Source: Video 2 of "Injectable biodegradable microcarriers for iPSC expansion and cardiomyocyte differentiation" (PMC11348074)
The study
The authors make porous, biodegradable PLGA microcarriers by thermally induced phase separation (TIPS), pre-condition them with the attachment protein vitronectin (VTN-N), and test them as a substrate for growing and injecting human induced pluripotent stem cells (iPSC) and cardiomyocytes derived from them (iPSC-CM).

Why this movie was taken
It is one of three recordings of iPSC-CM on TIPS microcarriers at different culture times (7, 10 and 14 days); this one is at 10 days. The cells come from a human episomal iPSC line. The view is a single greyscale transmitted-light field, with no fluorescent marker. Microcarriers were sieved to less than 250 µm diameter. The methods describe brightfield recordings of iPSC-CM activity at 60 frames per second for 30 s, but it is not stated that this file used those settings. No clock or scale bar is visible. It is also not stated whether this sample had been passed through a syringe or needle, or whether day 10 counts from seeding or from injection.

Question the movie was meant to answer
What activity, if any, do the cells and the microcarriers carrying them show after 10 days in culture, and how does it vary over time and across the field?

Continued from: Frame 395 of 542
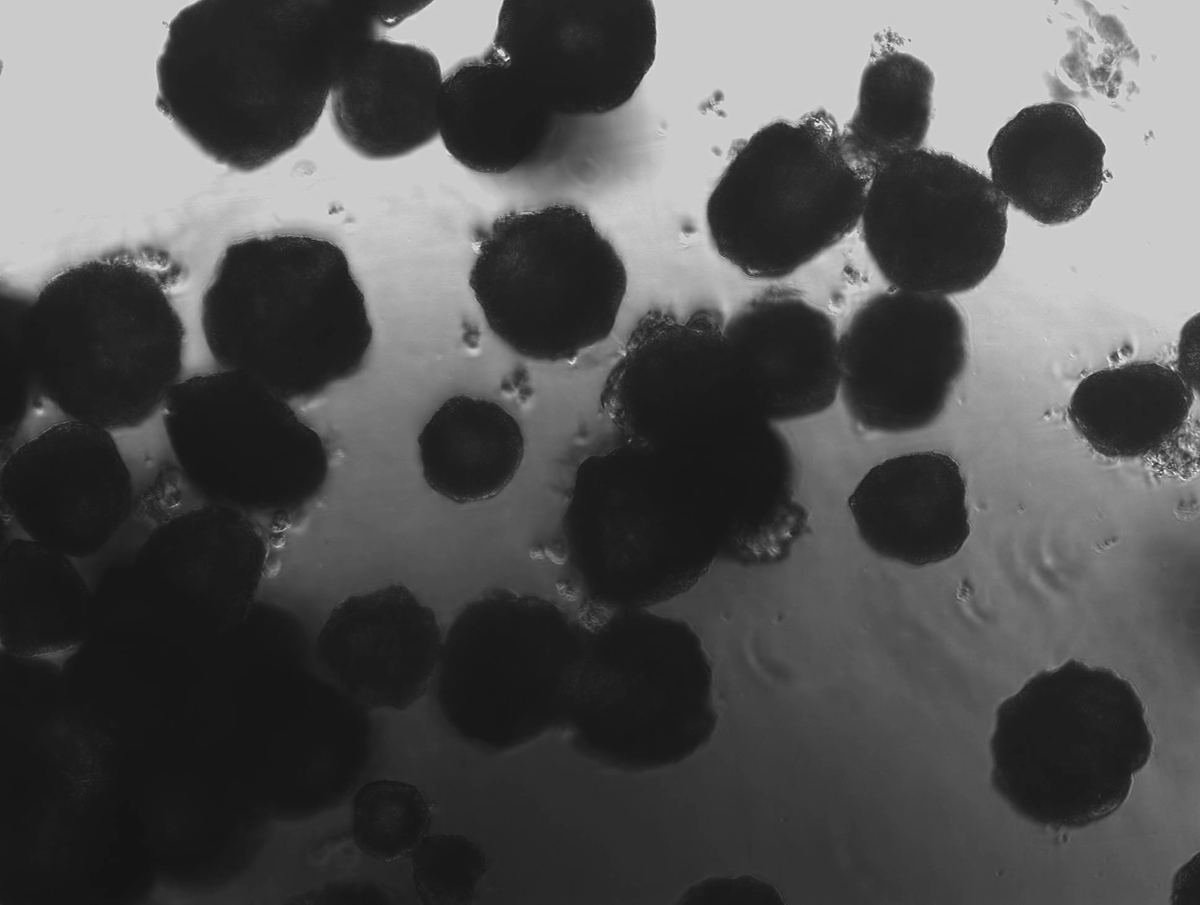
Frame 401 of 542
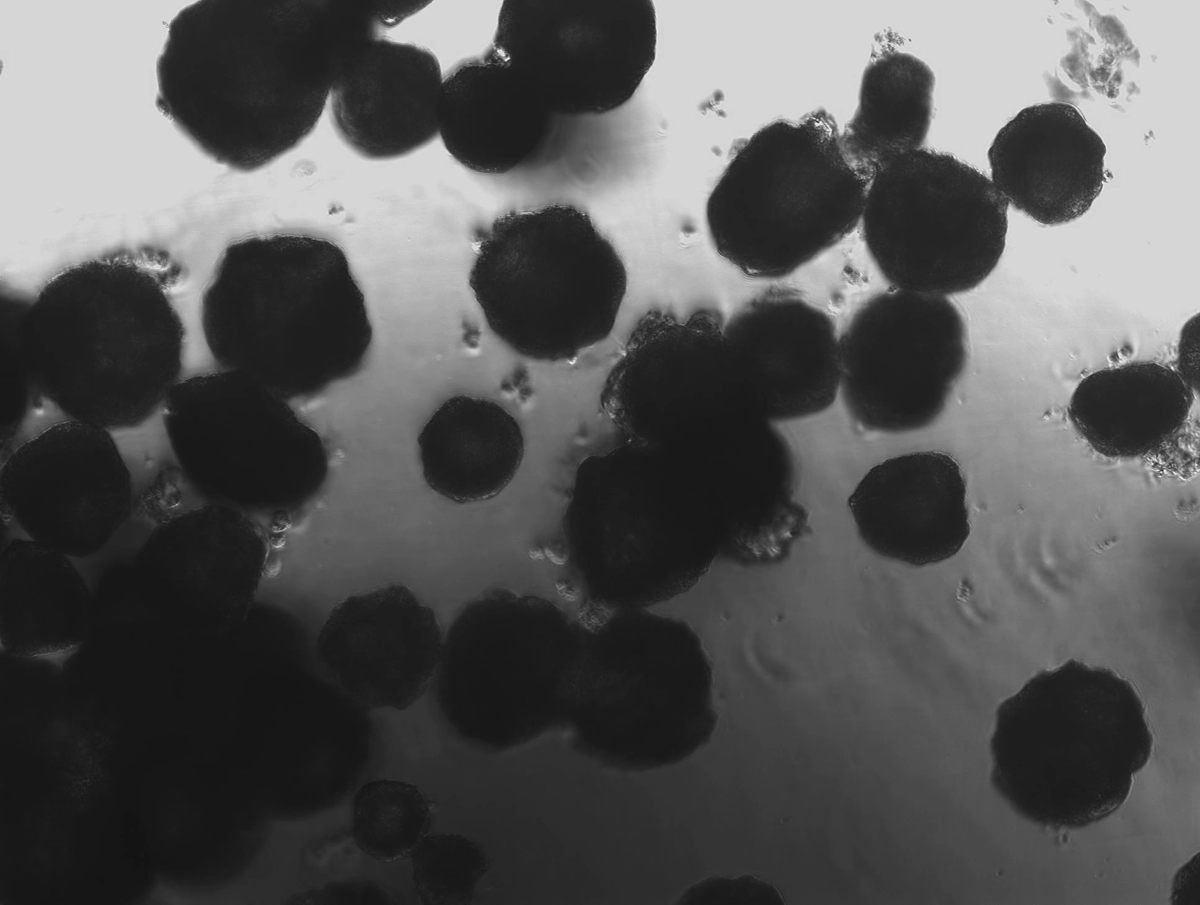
The main contracting tissue stays at rest, but smaller patches are active. The granular cap of the central cluster, most of the upper-right group and the lower row hold their relaxed positions. Meanwhile the translucent bridge and the left-hand carrier of the group pass through the peak of their local twitch, near frame 398. The out-of-focus carrier at the outer edge of the left-hand cluster starts a twitch of its own and peaks near frame 399, at about 1% of a carrier's diameter. The slight brightening covers empty medium too, so it is illumination.

For the main tissue this is diastole: pacemaking cells are probably drifting toward threshold while cytosolic calcium stays too low to engage the sarcomeres. That the bridge can contract without setting off the central cluster, although the two are joined mechanically, means that pulling alone does not trigger the main beat here and that electrical coupling between them is weak or absent.

The left-hand cluster's granular cap remains seated, so activity there is confined to its edge.

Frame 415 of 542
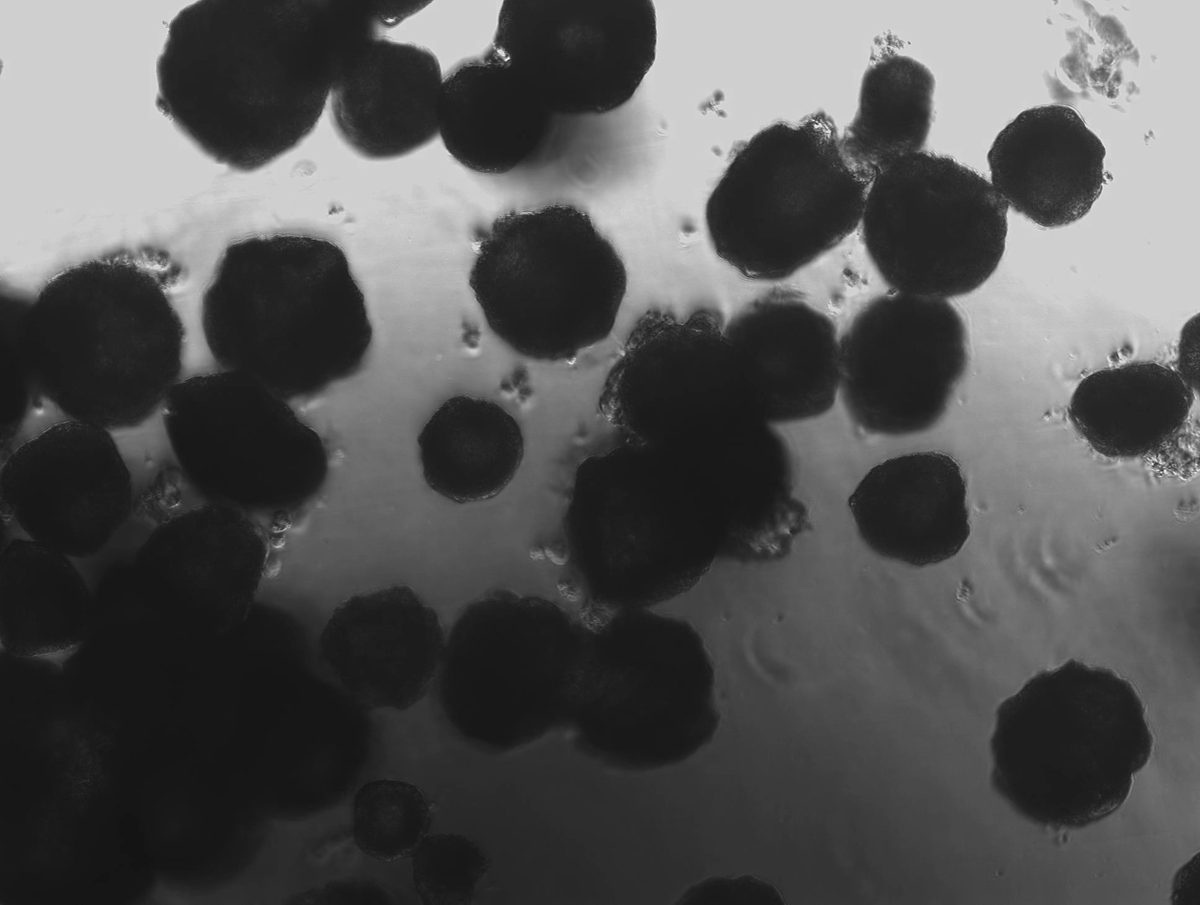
The cardiomyocytes fire a seventh time, earlier than expected. The central cluster's granular cap and the lower row begin to move at about frame 412-413, the upper-right group within the same frame or so, and by frame 415 the group has shifted by about 2% of a carrier's diameter along its usual path. The lone carrier beneath moves only about a tenth as far. Recoil is not yet visible.

This cycle lasted about 56 frames, after 78, 70 and 62, so the main pacemaker has been speeding up from cycle to cycle. At the unconfirmed 60 frames per second that is a change from about 1.3 to 0.9 s. Faster drift to threshold in the pacemaking cells would do this, through warming, rising calcium cycling or mechanical stimulation, none of which the movie reports. The size of the stroke is little changed, so cells appear to recover their calcium stores within the shorter cycle.

The local twitch of the bridge died away before this beat, again showing separate timing.

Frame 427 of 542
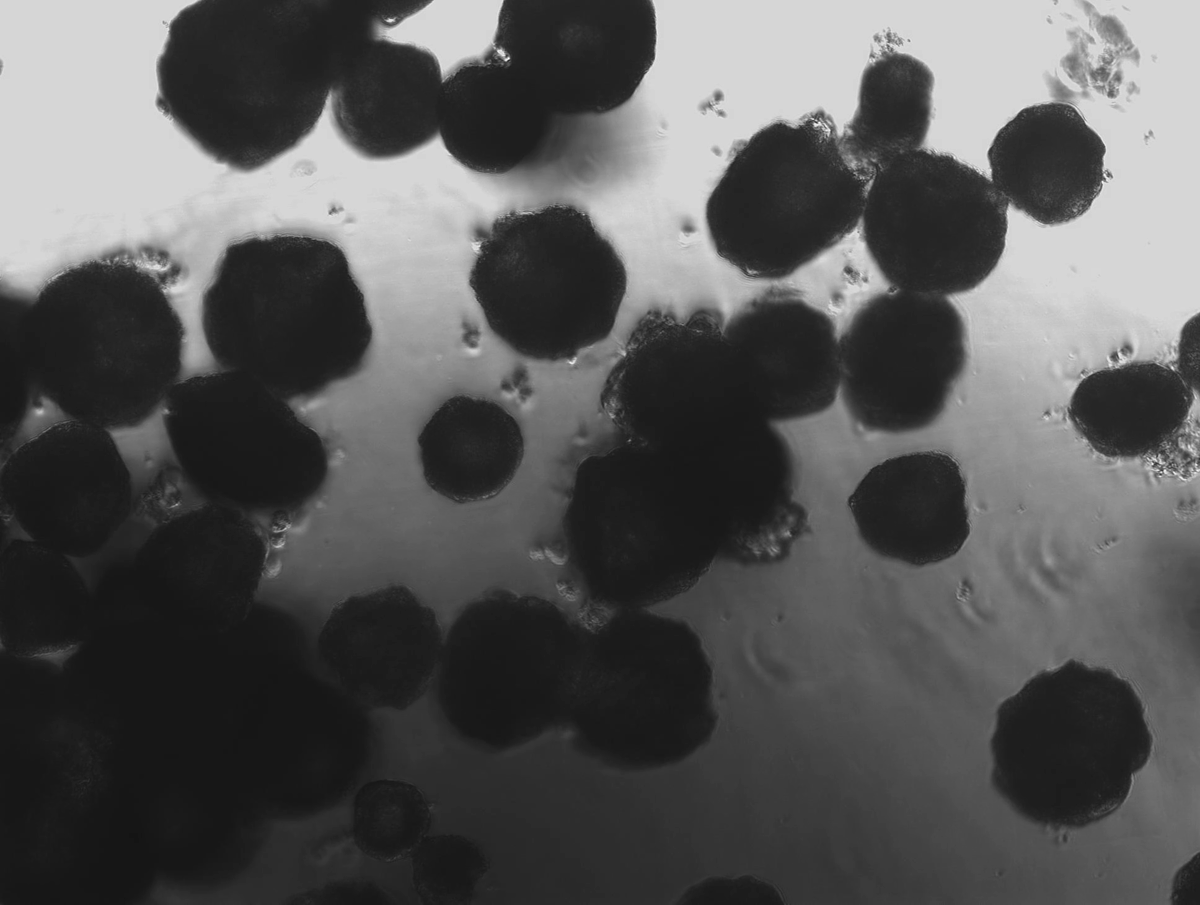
The cardiomyocytes reach the peak of the seventh beat near frame 417 and relax. The upper-right group is half-way back by about frame 420 and more than four-fifths back by frame 427, while the lone carrier beneath returns its own small shift. The touching pair below the central cluster and its left-hand neighbour follow about a frame behind. The granular cap of the central cluster again leads the return.

There is no long hold: carriers are displaced by more than half their peak for about seven to eight frames, and a fast recoil passes into a slow tail. This shape fits calcium falling soon after peak force, then viscoelastic return of matrix and attachments. At 60 frames per second the half-width would be about 0.13 s, short for iPSC-cardiomyocytes, so the true rate may be slower.

A carrier at the lower margin twitches near frame 418, independently timed. With main cycles of 56-78 frames so far, the next main onset should fall between about frames 469 and 491.

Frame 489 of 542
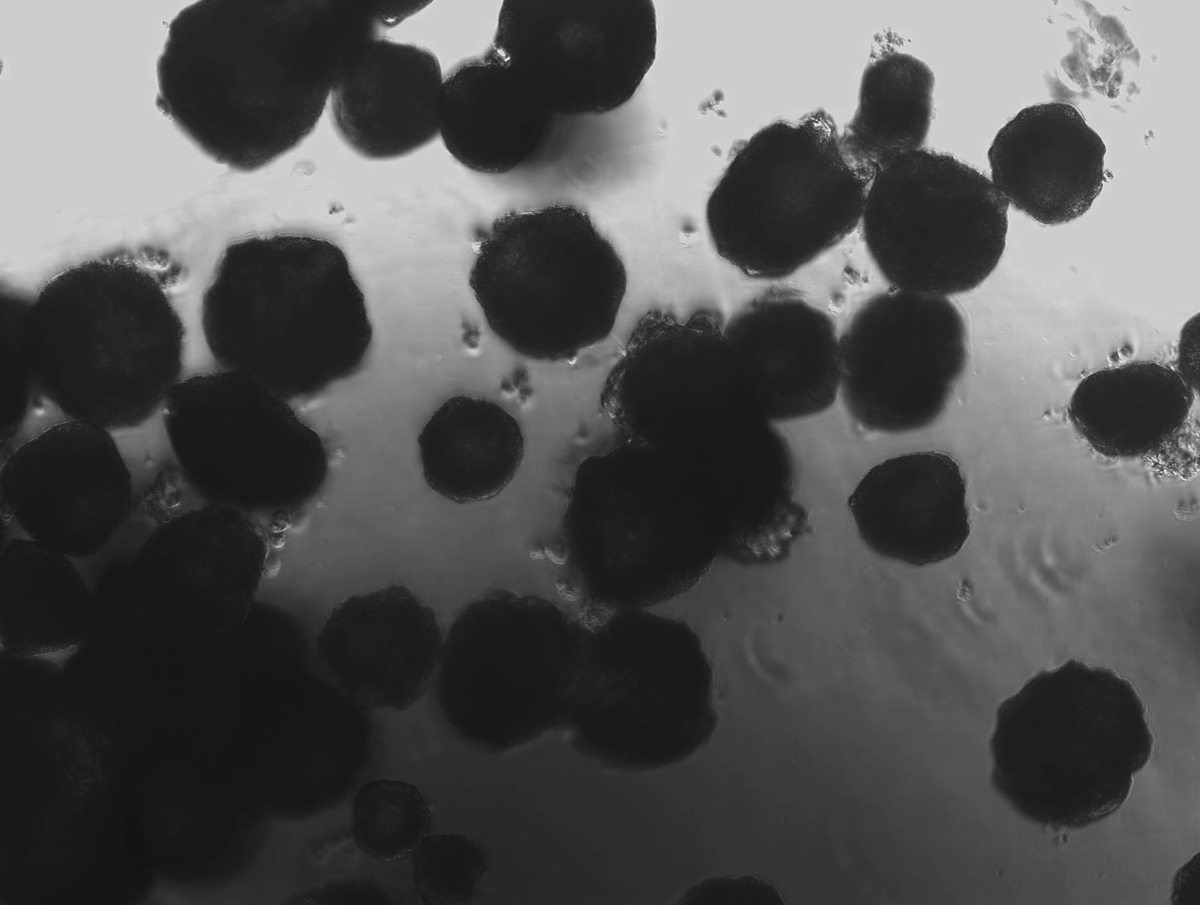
The cardiomyocytes complete an eighth beat inside this interval. The upper-right group rests until about frame 470, then moves with the central cluster's granular cap and the lower row by just over 2% of a carrier's diameter, peaks near frame 474, and is half-way back by frame 478. At frame 489 the lower row is still very slightly off its resting place: this is the tail of its recoil. The final dimming affects the whole field, so it is illumination.

The cycle lasted about 57 frames, close to the previous 56, so the faster pace has held, and no beat was dropped.

The bridge and left-hand carrier of the group twitch locally from about frame 466, some 74 frames after their last, and the main stroke overtakes this twitch within four frames. The near-coincidence is expected when two independent rhythms of about 74 and 57 frames slide past each other. The left-edge carrier twitches near frame 435 and again as the interval ends, keeping its own time.

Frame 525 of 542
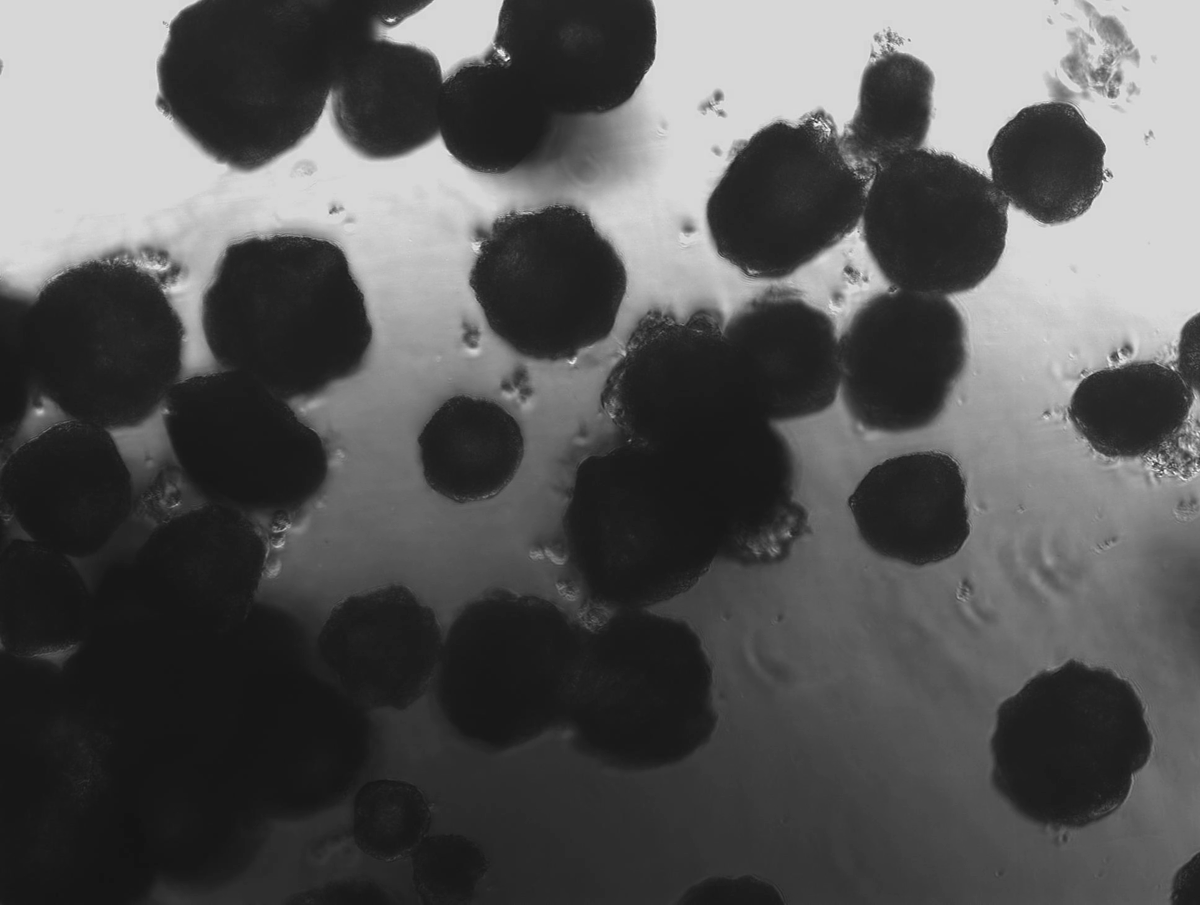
The main contracting tissue finishes its eighth recoil and stays at rest through frame 525, with no new beat. The upper-right group and the lower row creep back the last fraction of a percent of a carrier's diameter, and the granular cap of the central cluster returns to its resting place. The brightening over the left-hand cluster extends across the medium, so it is illumination.

About 55 frames have passed since the onset near frame 470. As the last two cycles lasted 56-57 frames and earlier ones up to 78, this is ordinary diastole near its end rather than a pause.

Smaller patches go on working meanwhile. The out-of-focus carrier at the outer edge of the left-hand cluster twitches and peaks near frame 494, a carrier at the lower margin near frame 505, and the carriers along the upper margin make one more slow shift of less than 1% of a diameter, greatest near frame 497. None of these sets off the main beat, which again argues against electrical connection across the field.

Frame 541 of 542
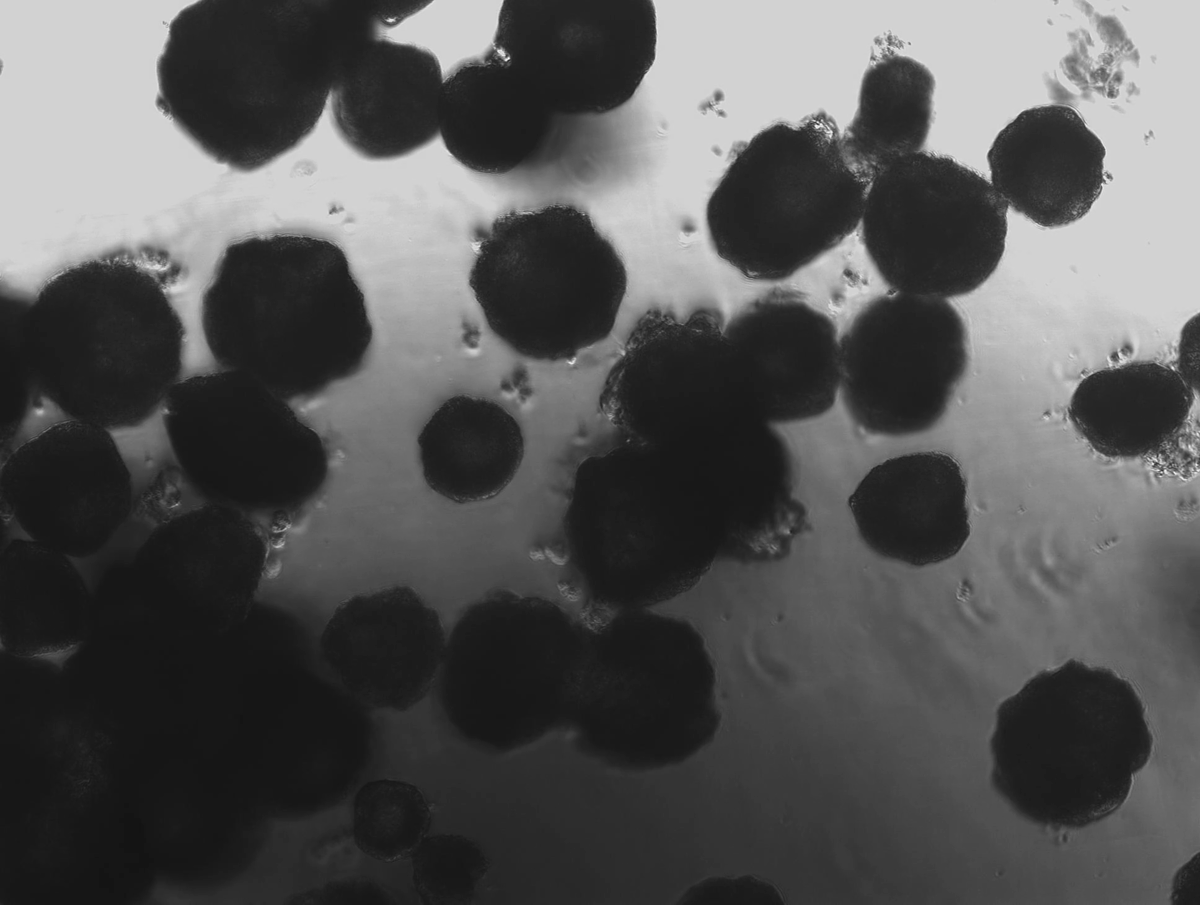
The cardiomyocytes fire a ninth time just before the movie ends. The central cluster's granular cap and the lower row start to move at about frame 536, with the upper-right group less than a frame behind, and by frame 541 the central carrier, the one below it and the small carrier across the bridge are at their peak, about 2% of a carrier's diameter from rest. The lone carrier beneath scarcely moves. The cap has already begun to return, but recoil of the carriers is not yet visible.

This cycle lasted about 66 frames, after two of 56-57, so the faster pace did not last. The nine onsets average 66 frames apart and range from 56 to 78, the loose rhythm of an immature pacemaker with a constant stroke.

The left-edge carrier and the lower-margin carrier twitched shortly before, near frame 528, on their own schedules. By day 10, then, one patch of tissue moves many linked carriers, and several smaller patches beat independently, while many carriers and the left-hand granular cap are not seen to contract.

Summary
Human iPSC-derived cardiomyocytes probably anchor to the carriers through vitronectin and deposited matrix. When spontaneous depolarisation triggers calcium release, their sarcomeres shorten and pull the carriers; calcium clearance and elastic attachments then allow return. Calcium, voltage and cell identity are inferred here, not seen.

The main tissue beats nine times, with onsets near frames 9, 82, 148, 225, 295, 357, 413, 470 and 537. Each time the upper-right group and the lower row move by about 2% of a carrier's diameter and, in the eight beats seen to the end, return. The stroke takes about 3-5 frames and displacement stays above half its peak for 6-7. Cycles last 56-78 frames, 66 on average. Smaller patches move on other schedules: the bridge and left-hand carrier of the upper-right group (near 73, 246, 322, 392 and 466), a carrier at the outer edge of the left-hand cluster (every 40-60 frames) and one at the lower margin (every 23-48). Carriers along the upper margin shift slowly five times. Lone carriers move little, and the left-hand granular cap shows no contraction.

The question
Yes: after 10 days the cells contract spontaneously, repeatedly and strongly enough to move carriers. Resting frame 222 against displaced frame 229 shows this best; the returns exclude drift, and lone carriers moving a tenth as far or less argue against stage movement. Activity is recurrent from start to end, with a cycle that shortens from 78 to 56 frames and then lengthens to 66, at nearly constant amplitude. Across the field it is patchy: one dominant tissue tows many carriers, and several patches keep independent time. The rate in beats per minute is uncertain. At 60 frames per second the mean cycle would be 1.1 s and the stroke under 0.1 s, shorter than the 164-451 ms measured in single iPSC-cardiomyocytes [PMC3984432]. If the 542 frames instead span the stated 30 s, about 18 per second, the cycle is about 3.7 s (16 per minute) and the stroke 0.2-0.3 s, which fits better. Electrical coupling, cell identity, change since day 7 and any effect of injection cannot be judged from this movie.

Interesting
First, the carriers converge. The upper-right group moves toward the inner side of the central cluster, the lower row slides toward the same side, and the granular cap there moves inward against the group, leading it by under a frame and returning first. The contracting tissue probably lies in the central cluster near this cap, with the other carriers towed. Confidence is moderate. Calcium imaging with displacement tracking, then troponin T staining of the cap, would test this.

Second, the bridge tissue keeps its own cycle of about 70-76 frames from frame 246 to 466, although main beats drag it at varying phases in between. Neither rhythm seems to reset the other, so mechanical connection exists without effective electrical coupling. Confidence is moderate, because some local twitches overlap main beats. Dye transfer or voltage imaging across the bridge would decide. In other work, cardiac spheroids linked only mechanically could synchronise under compression [PMC8313529], so pressing the carriers together is a useful further test.

Third, the main cycle speeds up and slows again while its stroke hardly changes. Ordinary variability of immature pacemakers or a temperature change could explain it; in other iPSC-cardiomyocytes the rate rises with temperature [PMC10098744]. Confidence in a cause is low. A longer recording at controlled temperature would separate these.

